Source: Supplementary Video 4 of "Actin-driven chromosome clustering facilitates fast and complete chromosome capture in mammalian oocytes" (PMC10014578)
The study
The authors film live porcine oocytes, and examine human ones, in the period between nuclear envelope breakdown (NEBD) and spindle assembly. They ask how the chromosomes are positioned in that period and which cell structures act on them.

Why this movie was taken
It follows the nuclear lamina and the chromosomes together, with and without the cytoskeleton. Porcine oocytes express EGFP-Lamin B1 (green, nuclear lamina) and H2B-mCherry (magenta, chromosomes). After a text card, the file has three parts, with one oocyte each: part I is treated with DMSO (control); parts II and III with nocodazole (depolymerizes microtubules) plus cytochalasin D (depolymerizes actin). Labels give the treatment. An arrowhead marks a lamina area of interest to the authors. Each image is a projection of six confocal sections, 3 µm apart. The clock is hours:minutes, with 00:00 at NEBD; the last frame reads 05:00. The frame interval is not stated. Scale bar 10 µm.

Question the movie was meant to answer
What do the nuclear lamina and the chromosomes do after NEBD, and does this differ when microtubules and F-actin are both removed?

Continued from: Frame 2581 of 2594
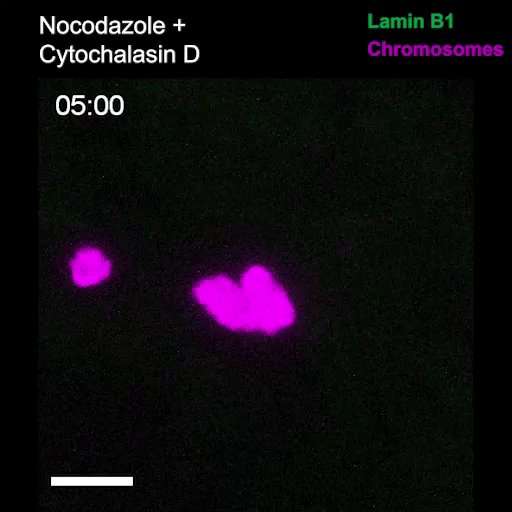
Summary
A pig oocyte must gather bivalents scattered through a nucleus 35-40 µm wide before its spindle can capture them. In all three oocytes the lamina outlasts NEBD: the nucleus is still full at 00:00, then wrinkles and shrinks while the chromosomes compact. The control, which begins with most of its chromatin in one territory, has all visible chromatin in one cluster by 00:40 and tightens it by 01:10. Its lamina collapses mainly from 01:10 to 01:40 and is fragmentary by 01:50, as the chromosomes begin to spread.

With nocodazole and cytochalasin D, one oocyte still has scattered chromosomes at 00:40. Rim-associated clumps then move in with the shrinking lamina, forming a loose cluster by 02:20 and a dense mass by 02:40. In the other, uneven collapse gathers chromosomes into local groups. A lamina strand parts from the outlying group between 01:40 and 01:50, the overall span stops falling at about 28 µm, lamin B1 nearly vanishes by 02:20, and two groups remain at 05:00. In both, the cytoplasm brightens as the lamina fades, so much of the lamin probably disperses. The lamina is probably a carrier that cytoskeletal forces make faster or more reliable.

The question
The movie answers partly. It shows clearly that lamina and chromosomes can move inward together under both drugs (frames 1171-1507), if the drugs worked; neither polymer is labelled. The treated oocytes differ from the control: one gathers about two hours later, and the other is still split at 05:00 (frames 2191-2581). The control clusters before its main lamina collapse (frames 553-697).

One oocyte per outcome gives no failure rate and leaves ordinary variation possible, and this control's head start makes it a lenient comparison. In another movie of the study, however, an untreated oocyte with fully dispersed chromosomes also clusters by 00:30, so the delay is probably real. Co-movement fits attachment, but cannot show whether lamina pulls chromosomes, chromosomes pull lamina, or membranes move both. Overlap in projections does not prove contact.

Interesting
1. The control's chromosomes cluster ahead of the main shell, whereas in the successful treated oocyte they move with it. The cytoskeleton may supply a faster, rim-independent route. F-actin is the likelier agent: another movie of the study shows actin cables among the chromosomes of an untreated oocyte at 00:10, and a compact cluster by 00:30. Confidence is moderate. Single-drug treatments with labelled actin and microtubules, tracked in full 3D, would test this.

2. The outlying group stops approaching once the lamina strand parts from it by 01:50, and the freed edge draws back; its gap to the lone clump reopens by 02:10, when the last visible lamina edge also lets go. Gathering may need a continuous lamina under tension. The timing is suggestive, but local depolymerization or hidden lamina could explain it. Laser-cutting the lamina in an oocyte that would otherwise cluster should strand chromosomes.

3. The central mass keeps tightening from about 02:40 to 04:50 with lamin B1 barely detectable, while the distant group stays put. Chromosome surfaces may adhere over short range. I am fairly sure of the movement, but not the cause. Labelling membranes and lamin A/C would reveal residual envelope. Perturbing Ki-67, which keeps mitotic chromosomes apart at entry and whose loss makes them stick together [PMC8786303], would test adhesion.

